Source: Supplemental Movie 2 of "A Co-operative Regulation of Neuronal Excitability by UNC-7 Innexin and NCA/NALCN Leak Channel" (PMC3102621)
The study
The authors combine mutants in unc-7, which encodes a gap junction protein (innexin) found in many neurons, with mutants in the NCA leak channel. They compare locomotion, drug response, synapse morphology and muscle recordings, and test which forms of UNC-7 can replace the missing protein.

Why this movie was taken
It is one of a set of behaviour movies, one per genotype, to be compared with a wild-type (N2) movie. The animals here are unc-7(e5), a null allele with an early stop codon, carrying no transgene according to the caption. It is a single panel of plain transmitted light without fluorescent markers or labels; the worms are apparently on a culture plate. Two worms are visible in the first and last frames, although the caption says "animal". Age, frame interval, playback speed and scale are not stated, and many frames in the file are repeats.

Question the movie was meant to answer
How do worms lacking UNC-7 move, and what body postures do they take?

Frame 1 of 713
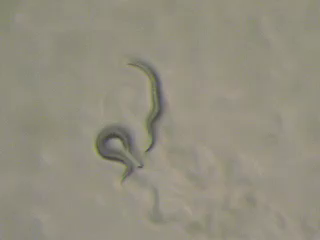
The crawling circuit of *C. elegans* is filmed here in two worms that lack UNC-7. A worm crawls on its side, as dorsal and ventral body-wall muscles contract in alternation and send bends along the body. Cholinergic motor neurons excite the muscle on one side while GABAergic neurons relax the other. The command interneurons select direction: AVB drives the B-type motor neurons for forward crawling, AVA the A-type for backing. From other work, UNC-7 helps form the gap junctions linking these interneurons to motor neurons, and its loss makes worms "kinkers". The movie asks whether bends still form, and whether they travel in order from end to end.

Muscle can clearly still contract strongly in these mutants, but the bending is unevenly distributed. One worm is folded into a deep loop, bringing its blunt, pale end, probably the head, close to the tapered tail, which is bent sharply the other way. Its neighbour holds a long, shallow arc along one half and tighter, shorter bends along the other, rather than an even sinusoid. That would fit poorly coordinated motor output, but wild-type worms also fold deeply during omega turns, so a single posture cannot settle it; whether these bends propagate is the test.

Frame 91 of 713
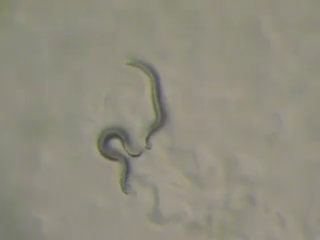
Both worms keep moving their ends while their midbodies stay almost locked, so neither crawls anywhere over this interval. The upper worm swings its lower end, probably the head, from side to side and finishes with the tip hooked. The bend behind it deepens nearly in place, and the far half keeps its arc. The folded worm sweeps its slender pale end inward, across its own body, and back out as its other end unbends and extends, yet its central loop persists.

Local contraction and relaxation therefore still work, but these movements do not develop into a bend travelling through the body. Head muscles have their own motor neurons, so head swings could continue while poorly coupled ventral-cord circuits hold the midbody. That is a guess, and a pause could look similar.

In the folded worm, the repeated searching swings of the pale, slender end fit my reading of it as the head, although both ends narrow and the assignment is only probable.

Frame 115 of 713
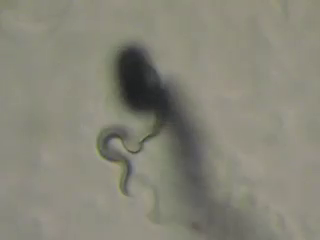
The experimenter now seems to be adding a touch stimulus to animals that were barely moving on their own: a dark, out-of-focus tool, probably a worm pick, comes in over the plate, passes above the folded worm and ends over the upper one. Whether it has touched either animal cannot be seen.

Before it arrives, the only clear movement is again at the ends. The upper worm unhooks its probable head and brings it up against the slender end of its neighbour, while the folded worm curls its free tip slightly further. The folded worm's central loop is still there after the tool has passed over it, with no escape movement yet.

In wild type, gentle body touch excites touch receptor neurons, which act on the command interneurons to drive backing or forward crawling. In unc-7(e5), however, the touch receptor neurons themselves respond poorly, because UNC-7 hemichannels are needed for mechanosensation there [PMC7010410]. A worm that ignores the tool may therefore fail to feel it as well as fail to carry bends along its body.

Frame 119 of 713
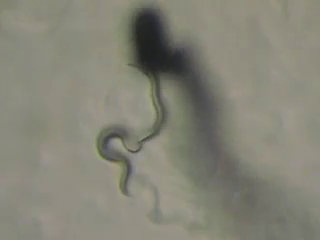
Neither worm has responded to the tool yet. As it withdraws along the upper worm, the uncovered body holds gentle, fixed bends, with its probable head still against its neighbour's slender end. The opposite tip, which emerges from behind the tool, is fine and tapered, which fits a tail, and it stays in place. The folded worm keeps its loop and now even its free end is still.

This stillness says little about the touch circuit. The upper body is not visibly pushed or dented, so the out-of-focus tool may simply be passing above it, and only a few frames have elapsed. If it does press near the tail, the posterior touch neurons (PLM) would in wild type promote forward crawling, through command interneurons that include AVB. Loss of UNC-7 could weaken this path twice, at touch sensing in the receptor neurons and at the coupling from AVB to the B-type motor neurons, and neither step has been tested here.

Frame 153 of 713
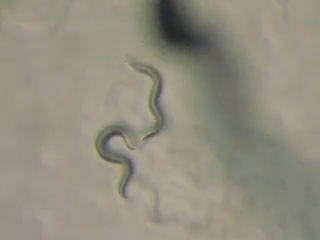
The upper worm now bends more strongly, perhaps because of the tool, but travels almost nowhere. After the tool makes repeated passes over its upper half, gentle curves sharpen into a tighter S as the tool returns and lifts away. The bend nearest its neighbour tightens and shifts slightly toward that end, while the worm draws back enough to break contact. The neighbour's slender tip loses its hook, but its central loop persists.

Midbody muscle and its motor neurons can therefore still be recruited, so the earlier stillness was not paralysis. If touch caused this, it probably did not come mainly through the gentle-touch neurons, whose responses are severely reduced in unc-7(e5) [PMC7010410]; other mechanosensory neurons could have driven the motor circuit through chemical synapses and remaining electrical ones. Contact itself is hidden, however, and spontaneous movement or a push from the tool could look the same.

With the tool gone, the upper worm's far end looks pale, but its near end still moves more, so the near end remains the more likely head.

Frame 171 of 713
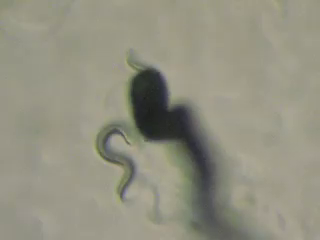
The tool now very probably presses on the upper worm, so this is a better touch test than the earlier passes, which may only have hovered. Its outline sharpens toward the worm's own focal plane as it comes down over the midbody. Around the time its edges become crisp, the worm's far end, probably the tail, swings outward, then curves more strongly beside the tool.

That swing could be active, with mechanosensory neurons driving local muscle contraction. The usual candidates are weakened, though: in unc-7(e5), touch receptor neurons respond poorly to gentle and harsh touch, and PVD responds poorly to harsh touch [PMC7010410]. It could equally be passive, since a pressed body pivots at its free end. The hidden midbody leaves open whether any bend is travelling, and one swinging end does not amount to backing or forward crawling.

The untouched neighbour keeps its central loop, drawing its slender tip in a little and slightly deepening the bend behind its free end. It still adjusts posture locally without going anywhere, as before.

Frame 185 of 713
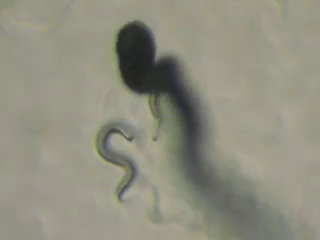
The upper worm still does not escape under repeated prodding: its midbody bends, but the body stays in place. As the tool shifts over its far half, a curved stretch of midbody shows beside the tool, on the side away from the neighbour. The near end, uncovered again, has moved only slightly away from the neighbour and keeps a gentle curve.

Strong local bending with an almost stationary end is what poorly propagated motor output would give, if coupling from command interneurons to the A- and B-type motor neurons is weak. A weak touch signal, expected when sensory neurons lack UNC-7, could also explain the lack of escape. The tool could also have pushed the midbody aside or pinned it, and it now hides the far end.

The near end shows a pale last segment ending in a small dark tip, much like the neighbour's searching end, so it is probably the head.

The neighbour unbends its slender tip slightly, while its central loop persists.

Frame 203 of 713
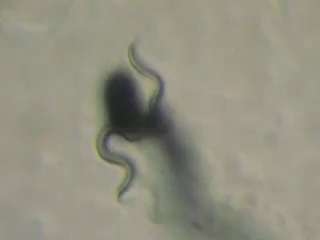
The upper worm is holding a standing bend instead of passing one along its body. Its strong midbody curve, convex away from the neighbour, sits in nearly the same place early in the interval and when the tool uncovers it again at the end, with the far half extending in a shallower reverse curve. Meanwhile the near tip, straight at first, swings away from the neighbour and hooks. Local muscle is therefore active at this end, and because the tip moves while the midbody stays put, simple dragging of the body is less likely, though the tool still hides part of it.

This fits motor neurons that can sustain contraction on one side without recruiting the next segment in sequence. It does not show which UNC-7 junction is responsible.

The near tip hooks as a searching head would, and the uncovered far end tapers finely like a tail, so the near end remains the more likely head.

The neighbour's loop persists but is opening: its slender end unbends and reaches outward before the tool covers that region, so this probably starts without direct touch.

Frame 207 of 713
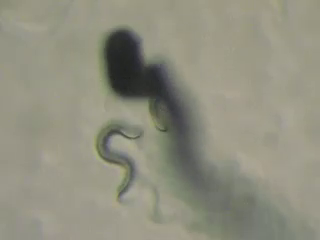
The upper worm holds its posture as the tool slides along it toward the far end. Its near tip stays hooked away from the neighbour in the same place, and the midbody bend and far tip have not shifted when last seen, before the tool covers them. The near half and midbody curve in opposite directions, so muscle on opposite sides probably stays shortened in adjoining regions. The bends alternate as in a crawling worm but do not visibly advance, which fits sustained local motor output without a travelling wave.

Only a few frames have passed, so this stillness is weak evidence for failed propagation. The body is not visibly dragged along either, so on this pass the tool may touch lightly or only hover, and the lack of escape need not mean a failed touch response.

The neighbour keeps its loop, with its slender tip still extended toward the upper worm, so it too shows no new response.

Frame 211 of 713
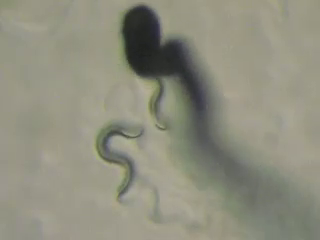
The upper worm still keeps its alternating bends in place and shows no escape as the tool moves on toward its far end. The newly uncovered stretch curves toward the neighbour in the near half and then reverses at midbody, and the near tip remains hooked where it was, give or take a shift too small to count as travel. Dorsal and ventral muscle are therefore probably still shortened in adjoining regions, without the contraction handing over to the next segment. The visible half is not pulled along by the tool, so muscle tone and grip on the agar may hold this shape, or the tool is simply not pressing here.

The neighbour's loop and extended tip are unchanged. With so few frames elapsed, and the upper worm's far half hidden, this supports the earlier picture of standing bends only weakly. It cannot show whether touch is reaching the command interneurons.

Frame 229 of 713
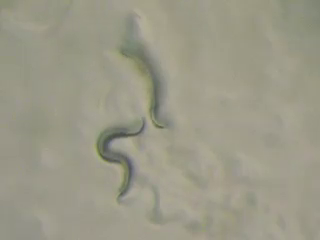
The upper worm releases one of its held bends but still does not crawl away. While the tool stays sharp over its far half, the near half's curve toward the neighbour flattens and the tip hook opens. Once the tool lifts, the hook re-forms and the uncovered body lies in a long, shallow arc, convex away from the neighbour. Its near tip ends almost where it began, so there is no net escape. The bend seems to fade in place rather than travel, though the tool hid the far half for most of this.

The earlier standing bend is therefore reversible, not a fixed deformity. Muscle on the shortened side probably relaxed, but the tool may have pulled the body straighter, since the far half has also lost its reverse curve; the returning hook could be fresh contraction or elastic recoil. The far end is pale and indistinct where the tool pressed, so its final posture is hard to read.

The untouched neighbour curls its slender tip again early in the interval and then holds it, with its central bend unchanged: local motor output again, without propulsion.

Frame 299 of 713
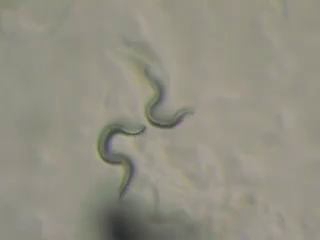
The upper worm now makes a short burst of real travel, the first clear displacement in this movie, and then stalls. Soon after the tool leaves, its near end pushes outward, away from the neighbour, by about a third of a body length, and the body follows around a new curve that stays roughly fixed on the plate. In crawling, that means the bend is passing backward along the body, so propagation without UNC-7 is impaired but not abolished, which weakens my earlier picture of purely standing bends. Because the leading end is the probable head, this is probably forward crawling.

The wave soon falters: the near tip flicks and draws back slightly while the loop behind it and the reverse midbody bend deepen in place. Residual coupling, chemical drive or stretch feedback could carry one bend without sustaining a rhythm, though that is a guess. Other workers describe the same limit: these mutants usually crawl no more than one body length forward before kinking [PMC2694797]. The movement could be a delayed touch response or spontaneous.

Pale marks remain where the far end lay, so some of its earlier pale appearance was probably disturbed agar.

The neighbour uncurls its slender tip and straightens its free end but keeps its main bend; the tool is only now approaching it.

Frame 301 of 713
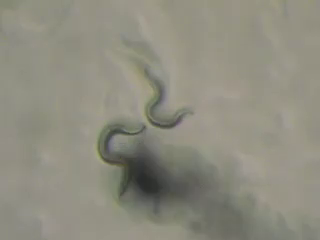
The folded worm has not responded yet, though it is now the animal being tested. The tool swings from beyond its free end to lie over or beside its free half, while the central loop, the reverse bend behind the free end and both tips stay essentially where they were. The uncovered edge of that half shows no clear push or dent, and the tool is still blurred, so it is probably hovering rather than pressing.

With only two frames elapsed, the stillness says nothing about touch sensing or the command interneurons. It does give a starting posture: opposite bends in adjoining regions, probably held by muscle shortened on opposite sides. Until now this worm served as a rough untreated comparison, moving its ends without travelling. If touch recruits its motor circuit, the test is whether the loop moves along the body or only deepens in place.

The upper worm remains stalled in its new posture, so its burst of travel has not resumed.

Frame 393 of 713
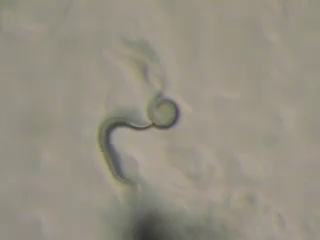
Both worms now travel, so loss of UNC-7 has not abolished propulsion. The upper worm resumes the movement I had called stalled: its leading tip, probably the head, curls around, and the body follows almost the same circular track, drawing the trailing S-bend in until most of the worm forms a closed coil, which it then holds. Bending is evidently passed along one side, but the opposite bend needed to straighten the path does not follow, perhaps because motor output is biased to dorsal or ventral muscle.

The folded worm is pressed on its free half, probably the tail half: the sharply focused tool shoves the body and leaves a dent in the agar. Its main bend opens as the tool is pulled back, perhaps passively. After the tool lifts, though, the touched end withdraws, its reverse bend flattens, and the slender searching end extends to the coiled neighbour. This is probably an active retreat from touch led by the head, and so forward crawling, the direction a wild-type worm takes when touched near the tail. It is notable because touch sensing in receptor neurons and PVD is poor in unc-7(e5) [PMC7010410]; other neurons may have carried a press this strong. Head and tail remain unconfirmed.

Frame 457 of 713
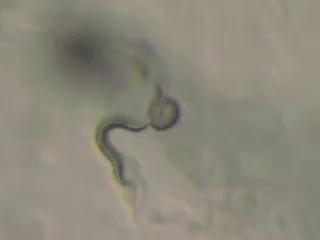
The coiled worm starts to slip back out of its coil with no tool near it, while the folded worm reaches toward it and withdraws without crawling. The folded worm's slender end, probably the head, first extends until it lies over the coil's rim, then bends back until it lies just beside the ring. Its tail tip stays in the same groove throughout and its main bend barely advances, while the curve in its other half sharpens. This is therefore mostly a reach, made by straightening and re-bending a few segments, and not a clear switch between forward and backward runs.

The upper worm first draws its outer tip, probably the tail, in against the ring. The tip then pokes out toward the old track and lengthens, while an inner end shows inside the ring. It may be backing along its own coil or only relaxing that tip; the persistent ring suggests sustained contraction on one side. The tip emerges after the neighbour's contact, so touch could have prompted it, but spontaneous activity is equally possible. The tool returns only at the end, blurred and away from both worms, so it did not start these movements.

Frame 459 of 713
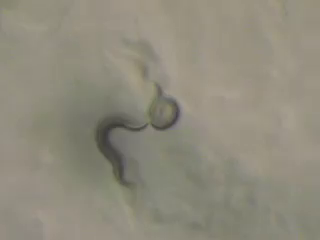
Neither worm has visibly changed its motor output over these two frames. The folded worm keeps its main bend and the curve in its other half, with the slender tip still right beside the coil, possibly touching it. The coiled worm keeps its ring and its protruding outer tip, so contraction is probably still biased to one side.

The tool has moved toward the folded worm's main bend but is too blurred to show contact. The bend looks darker and broader because of the tool's shadow, not because muscle there has shortened further, and the body is not pushed or dented. Stillness over so short a time therefore cannot show whether touch neurons have been activated or have failed to drive the command interneurons. It does give the posture against which any response to a second prod can be judged.

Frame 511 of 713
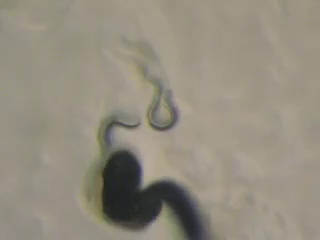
The coiled worm now backs out of its coil, which supports the reversal I earlier could not separate from a simple relaxing tip. Its outer end lengthens along the old track while the inner end shifts across the ring and out to its edge, opening the coil into a teardrop. The body is sliding along its own curve, opposite to the way it coiled. Because the end that led the coiling was probably the head, this run is probably backing, driven by the A-type motor neurons. In other work, unc-7 mutants back in fairly smooth waves at first, then kink and stop [PMC2694797]. The command circuit can evidently switch direction without UNC-7. The exit starts before the tool sharpens and away from it, so it is probably spontaneous.

The other worm draws its slender tip clear of the coil and curls its free end more strongly while the tool is still blurred. The tool then sharpens beside that end and probably presses over the free half, with agar deformed alongside. The exposed main bend and slender tip hardly move, so no retreat is visible yet; the covered half could be responding or pinned.

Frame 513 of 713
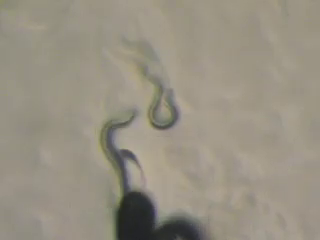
The worm under the tool was very probably pressed, and its slender tip has now swung, but this cannot yet be called an active response. As the tool slides toward the free end, it leaves a sharp, crescent-shaped mark beside the body that matches its earlier edge, probably a dent in the agar. This strengthens my reading of contact in the last note.

The newly uncovered midbody runs fairly straight toward the tool, while the main bend stays in place and the slender tip lifts outward. Touch-driven motor output could relax muscle on one side and move the tip, without a bend passing along the body. However, the change is abrupt and coincides with the tool's movement, so release of a pinned body or dragging could produce the same shape. The worm shows no clear retreat, and its free end remains hidden.

The untouched neighbour holds its teardrop, so its exit from the coil has not visibly advanced over these two frames.

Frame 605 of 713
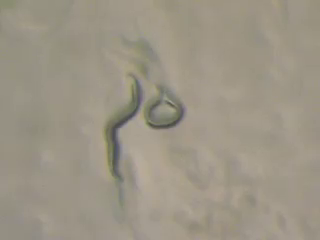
The prodded worm now makes a real retreat, which makes an active touch response more likely than the passive release I left open. Once the tool is gone, its touched end draws away, leaving a faint track, while the slender tip leads past its neighbour. At first the main bend stays nearly fixed on the plate as the body slides through it, so the bend is passing back along the worm; later it flattens as an opposite bend deepens behind the leading tip. Alternating bends can therefore propagate without UNC-7, perhaps through chemical synapses, remaining junctions and stretch feedback. Travel soon slows, however, and the trailing end almost stops.

The leading tip swings to both sides like a searching head, so this is probably forward crawling away from a touch near the tail, as in the retreat after the first prod.

The untouched neighbour's exit is interrupted: its inner end first reaches out of the teardrop's mouth, then its outer end is drawn in, the two limbs close together at the mouth, and the ring widens. The body is sliding back the way it coiled, so direction switches again while the one-sided contraction persists.

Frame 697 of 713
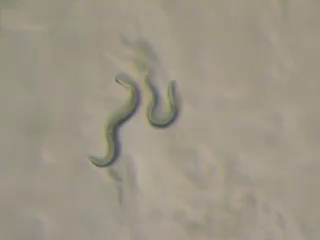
Both worms change direction with no tool present, showing again that without UNC-7 the circuit can switch runs but sustains them poorly. The prodded worm first continues its retreat: its searching end, probably the head, hooks away from its neighbour and extends around that bend, while the trailing end slides up its old track. It then reverses. The former trailing end turns off that track into a new bend, as the other end is drawn back around the upper curve. Bends thus pass both ways along the body, probably as the balance shifts from B-type to A-type motor output, so the second run is probably backing.

The neighbour's ends shuttle at the coil's mouth before the outer end lengthens along the old track and the inner end slips free, opening the ring into a U. Its exit therefore resumes, again probably as backing. The limb along the track now bears an opposite bend, so the one-sided contraction is no longer body-wide, though the deep central bend persists.

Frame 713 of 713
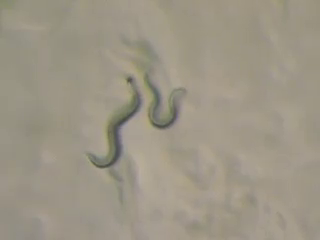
Without UNC-7, the motor circuit can still switch bending from one side to the other, but here the change stays mostly local. The neighbour, untouched by the tool, curls its free end, probably the head, away from the prodded worm, while its deep central bend and its end by the old track stay put. Both ends now bend opposite to the middle, so the one-sided contraction has loosened further. Muscle on the other side of that end has probably been recruited, perhaps by head motor neurons, but the new bend has not yet passed into the midbody.

The prodded worm unhooks its upper end and draws it in slightly, while its lower tip creeps forward. Its latest run, probably backing, therefore continues only weakly, with the midbody bends nearly fixed.

Overall, both worms make strong bends, reverse and travel briefly, but sustain propagation poorly, and each ends within about a sixth of a body length of where it started. The wild-type worm filmed for comparison keeps passing bends along its body and covers almost a body length in 180 frames. That fits weakened coupling between command interneurons and motor neurons, although this movie cannot identify the junction. Head and tail are probable, not confirmed.

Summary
*C. elegans* crawls by passing alternating dorsal and ventral bends along its body. Command interneurons choose the direction by driving A-type (backing) or B-type (forward) motor neurons. UNC-7 in AVB is needed for the AVB junctions onto B-type motor neurons [PMC2694797]. Both worms here lack UNC-7. The movie gives no frame interval, so times are frame numbers.

In frames 1–91 the ends moved while the midbodies stayed nearly locked. A tool, probably a pick, repeatedly covered the upper worm from about frame 115 to 229. The worm bent more strongly but barely travelled. By frame 299 it made a short run, probably forward, and by 393 it had curled into a closed coil.

The second worm was pressed on its probable tail half before frame 393 and again around 505–513. Each time it withdrew after the tool lifted, slender end leading, most clearly between 513 and 651. The coiled worm slid out, back in and out again with no tool on it (from about 430), and the prodded worm reversed on its own after about 651. By 713 the coil had opened into a U with opposite bends at its ends. Muscle and direction switching therefore work, but runs are brief.

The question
Worms lacking UNC-7 make strong, uneven bends that often stay in place: a deep bend that only slowly loosens from a crossed loop to an open U (frames 1–229), a nearly closed coil (from about 365 to 459) and a deep U (713). They are not paralysed. Bends do pass along the body in both directions, giving short runs (229–259, 305–365, 513–651, 651–697) that stall or reverse. Each worm ends within about a sixth of a body length of its starting place. The wild-type movie shows a regular wave that carries the worm almost a body length in 180 frames, and a mutant with UNC-7 restored in all neurons crawls away through several bends after a prod near its tail. This matches earlier descriptions: *unc-7* mutants usually go no more than one body length forward before kinking, and forward crawling suffers more than backing [PMC2694797].

Head and tail are inferred from searching movements and the leading end, so forward and backing are probable. Frame rates may differ between files, and there are few animals, so speeds should not be compared closely.

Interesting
1. The upper worm coiled, then slid out, back in and out along nearly the same circle (299–713). Command output may switch direction while a dorsal or ventral bias persists, though the groove in the agar could also guide it. The sliding is fairly certain, the cause is not. Test: muscle calcium imaging with a vulval marker, on fresh agar.

2. The second worm retreated after both firm presses, although touch receptor neurons and PVD respond poorly to touch in *unc-7(e5)* because UNC-7 hemichannels serve mechanosensation [PMC7010410]. Other high-threshold neurons may detect the press, or the timing may be chance, since spontaneous runs also occur. Poor touch sensing may likewise explain why the upper worm ignored so much prodding. Test: optogenetic activation of touch neurons in *unc-7* and N2, and UNC-7 restored only in touch neurons.

3. The ends often moved while the midbody held its shape (1–91, 203, 393–457, 697–713). End segments may have drive that depends less on UNC-7, such as head motor neurons. The observation is firm, the explanation is a guess. *unc-7(e5)* also has extra AVA-to-B-type junctions, but killing AVA did not improve forward crawling [PMC2694797], so these are not the sole cause. Test: segment-by-segment curvature tracking with head markers, and UNC-7 rescue restricted to command interneurons or motor neurons.

